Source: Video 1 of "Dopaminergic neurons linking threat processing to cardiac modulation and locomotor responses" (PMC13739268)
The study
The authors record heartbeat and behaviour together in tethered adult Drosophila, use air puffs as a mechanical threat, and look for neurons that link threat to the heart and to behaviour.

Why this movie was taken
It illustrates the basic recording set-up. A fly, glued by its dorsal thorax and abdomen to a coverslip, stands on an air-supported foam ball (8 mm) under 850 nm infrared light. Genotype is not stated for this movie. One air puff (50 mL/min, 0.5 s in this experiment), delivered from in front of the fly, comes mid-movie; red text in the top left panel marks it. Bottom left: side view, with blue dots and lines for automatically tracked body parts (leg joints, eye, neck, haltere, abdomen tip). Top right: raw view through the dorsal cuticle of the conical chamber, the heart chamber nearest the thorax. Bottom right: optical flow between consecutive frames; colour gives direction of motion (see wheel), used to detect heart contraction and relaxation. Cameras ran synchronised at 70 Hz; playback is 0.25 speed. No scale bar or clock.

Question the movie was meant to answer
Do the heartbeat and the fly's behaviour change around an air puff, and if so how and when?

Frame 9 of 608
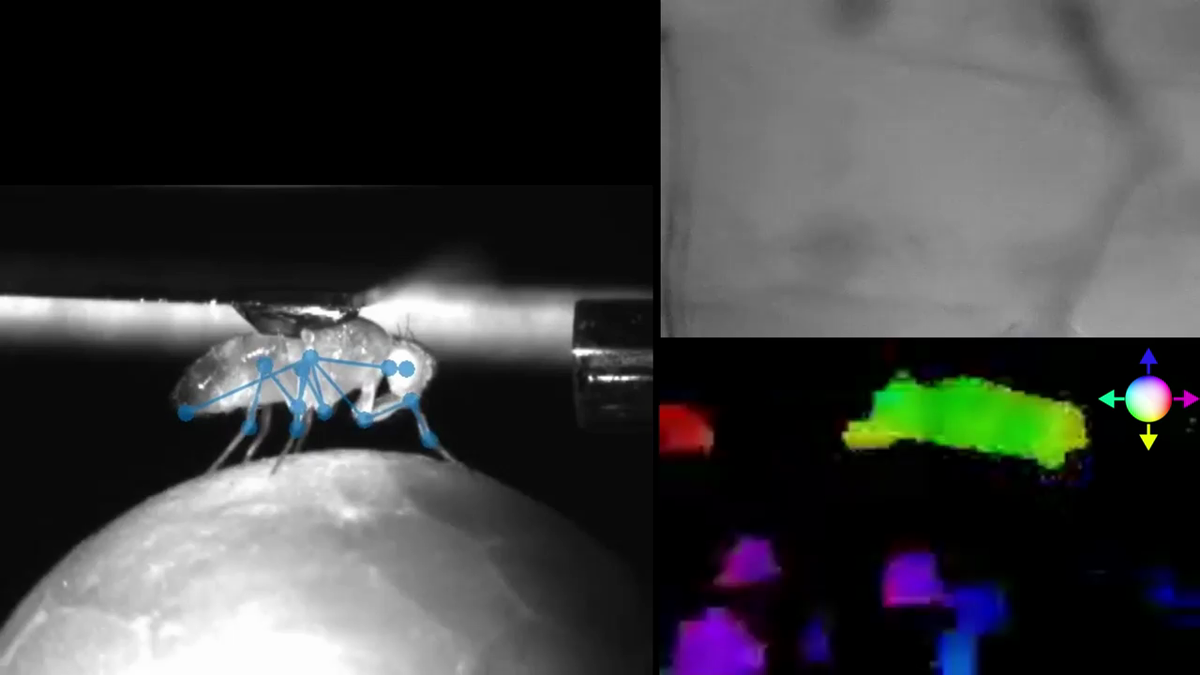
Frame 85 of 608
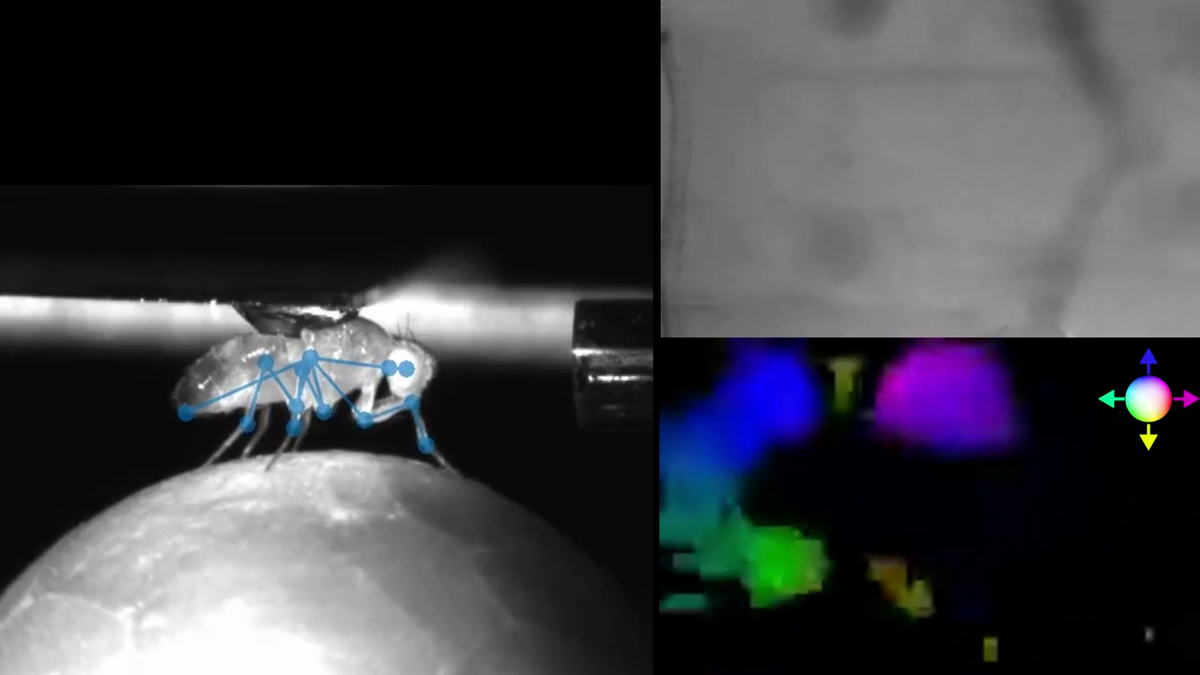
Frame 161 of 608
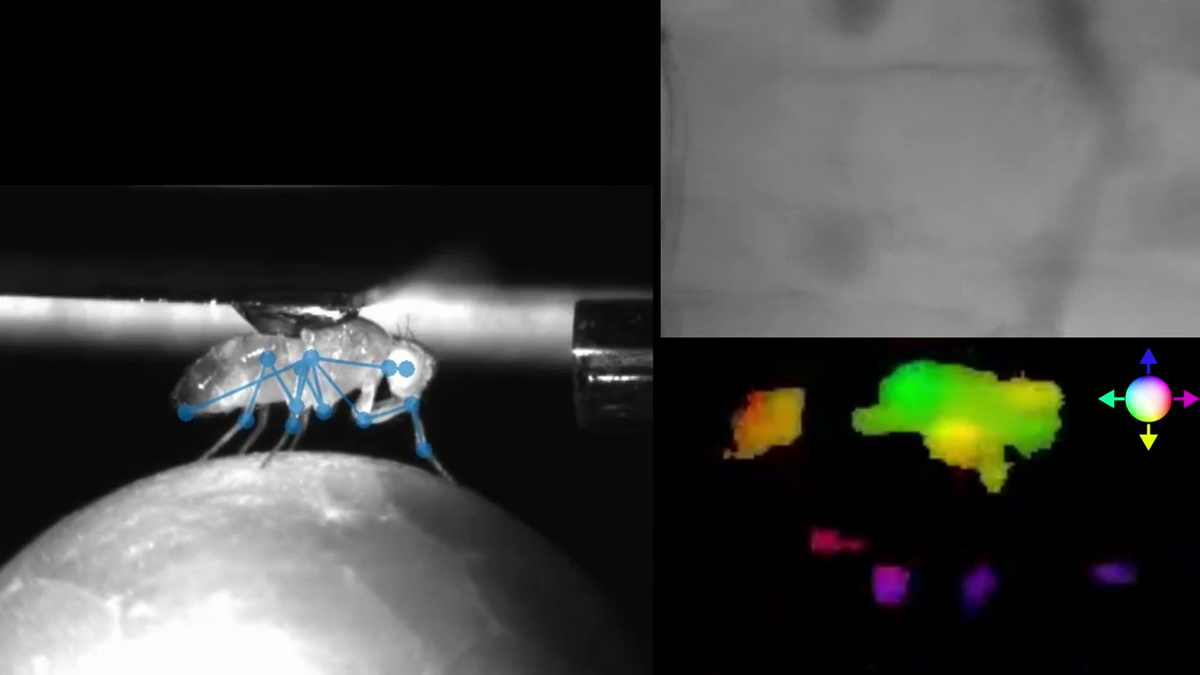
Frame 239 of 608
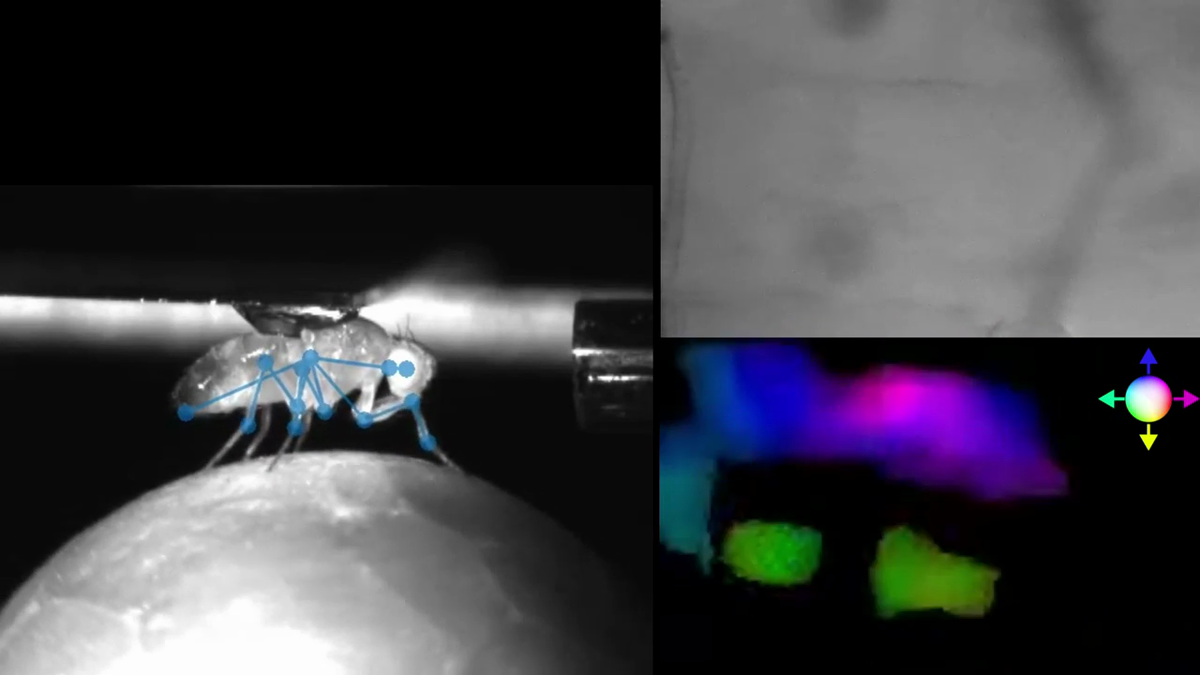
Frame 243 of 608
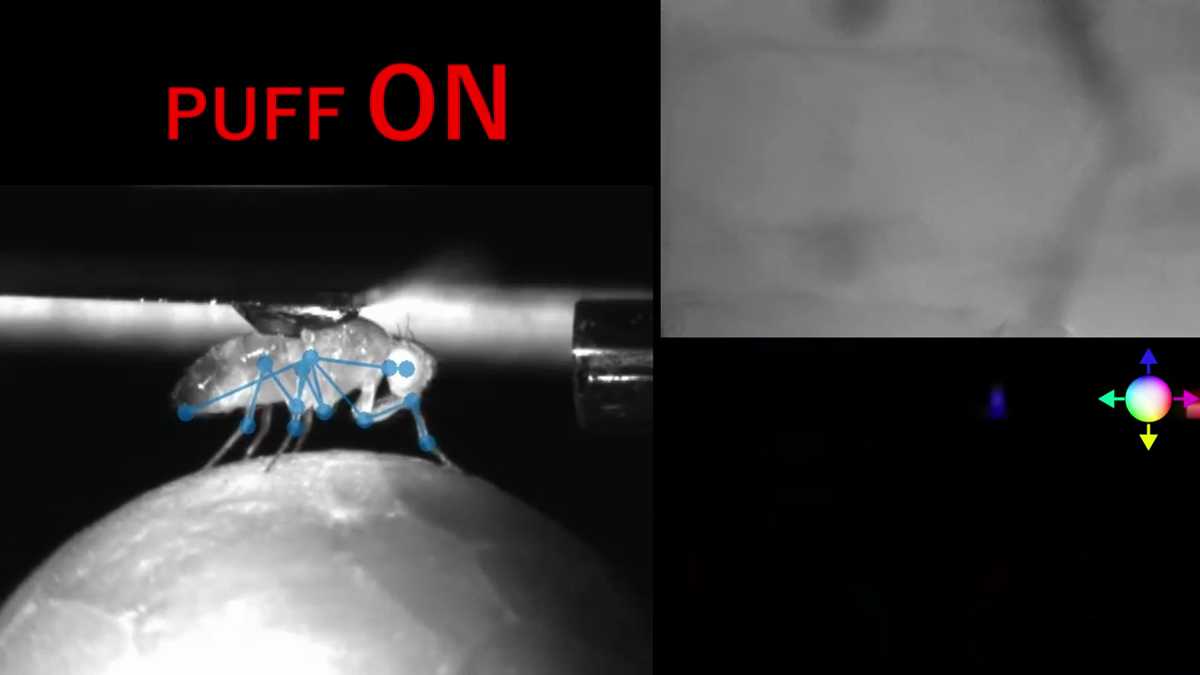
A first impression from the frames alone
Beat rate, contraction order and resting width may change together as two heart modes. In the opening beats and from frame 335 to about 560, the heart beats slowly, motion starts beside the dark band, and the chamber rests narrower once the pause has ended. From about frame 103 to 285 it beats fast, the opposite end leads and the chamber rests wider. The last beat shows a wider diastole and the opposite-end order again, although its interval is still about 0.27 s. The slowing after the puff could therefore be a switch of pumping mode rather than a simple drop in pacemaker rate. Drosophila hearts are known to alternate direction; a puff-driven switch is a guess. The 10 ms lead in fast beats is close to the sampling limit.

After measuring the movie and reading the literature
Fly heart may reverse its squeeze after puff
In one example fly, one wall of the heart chamber squeezes in the opposite order during slow beats, including those after an air puff, but the same switch also happens without a puff and the other wall does not clearly show it.

Not shown first: whether the puff causes the change, and whether a wave truly reverses along the whole heart. There is one fly and one puff, the second wall of the chamber does not clearly agree, and neither other measured movie confirms it.

Insect hearts often change beating direction. This is documented in intact tethered adult Drosophila (PMC5362267) and measured in mosquitoes (PMC2944847). The question was whether the slow heartbeat after the puff in Video 1 is such a switch.

On the upper wall, contraction order does switch. The end beside the dark band leads in two measurable opening beats, the opposite end leads from about frame 103 to 285, the dark-band end leads from 335 to 565, and the last beat flips back. The bootstrap interval excludes zero in 15 of 18 measured beats, and none of those contradicts the blocks. My flow analysis and the authors' flow panel both match in sign in 18 of 18 beats, though all three use the same images and many lags are below one camera frame. The lower wall is left-first in all nine left-first beats but right-first in only five of nine others. A change in upper-wall shape therefore remains a rival.

Rate goes with order: intervals average 288 ms in right-first runs and 209 ms in left-first runs, but the last left-first beat still follows a slow 267 ms interval. Resting width does not go with order. Opening right-first beats rest as wide (207-211 pixels) as fast beats (mean 213); only the beats after the pause and its first contraction are narrow, 155-177. The proposed three-part mode shrinks to two linked features.

Two contractions after puff onset keep the fast-block order, one clear and one weak. A 517 ms interval follows, and right-first beats begin about 0.77 s after onset. This timing would fit a response. But two of three switches occur away from the puff, and the slow mode was present before it. I put a puff-triggered switch at about one in five.

In Video 5 the lower wall flips after the light arrest, but the upper wall is right-first before and after, so it is not a repeat. Video 4 is unresolved.

The source passages read count systolic peaks and do not discuss beating direction; its figure images could not be viewed. Reversal itself is ordinary. What remains is a caution: score beat direction in the existing ten-trial recordings, and ask whether reversals cluster after puffs.

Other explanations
(1) Given a reversal, coincidence of a spontaneous switch with the puff: about 75%. For: 2 of 3 switches are away from the puff. Against: only the post-puff switch carries a 517 ms interval.
(2) Changed shape of the upper wall, not a reversed wave: about 12%. For: lower wall flips in only 5/9 right-first beats; in several right-first end-diastoles the upper wall tilts down to the right. Against: order is seen from 25% to 75% of contraction and in relaxation colours.
(3) Sampling or tracking artefact: about 5%. For: lags near the frame interval. Against: blocked signs, 15/18 bootstrap intervals exclude zero, the largest lags are 26-33 ms.
(4) Pacemaker slowing with no order change at all: about 3%.
(5) Two modes with their own resting widths: about 10%; opening right-first beats are as wide as fast beats.
(6) Posture, focus or flicker behind the later narrowing: about 50%, inferred. For: left-edge trachea and leg posture look different after the puff, and brightness flickers from about frame 268. Against: side-view motion shows one burst near 251-290, then values like those before the puff.

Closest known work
PMC5362267 (opened): nearest. Intact, unanesthetized, tethered adult Drosophila; Fig 1E legend marks anterograde and retrograde epochs, Video 1 legend notes periodic reversal of peristalsis. Same phenomenon and similar preparation; no threat stimulus in passages read. 
PMC2944847 (opened in part): mosquito heart reverses 19.2 times/min, periods averaging 3.96 and 2.30 s; states CCAP and glutamate selectively regulate anterograde and retrograde rhythms in Drosophila. 
PMC2932686 (search abstract only): mechanical constraint causes pauses in the fly heart. 
Wasserthal 2007, Dulcis and Levine 2005 and Dulcis 2001 are known only as citations; not opened (a check failed). Left as new: only that this puff example contains an apparent order switch coinciding with the slowing.

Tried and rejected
Resting width as a mode property: rejected. Lower wall as a replicate: not met, 5/9 right-first. Video 5 as a replicate: withdrawn, upper wall does not flip. Video 4: unresolved. Landmark drift: left-trachea shifts (+15 to -48 px) are unstable and not used; the top blob is steady but cut by the image edge; first drift run failed. Not run: order in Video 2; repeated puffs or no-puff controls (not available as movies of this set-up).

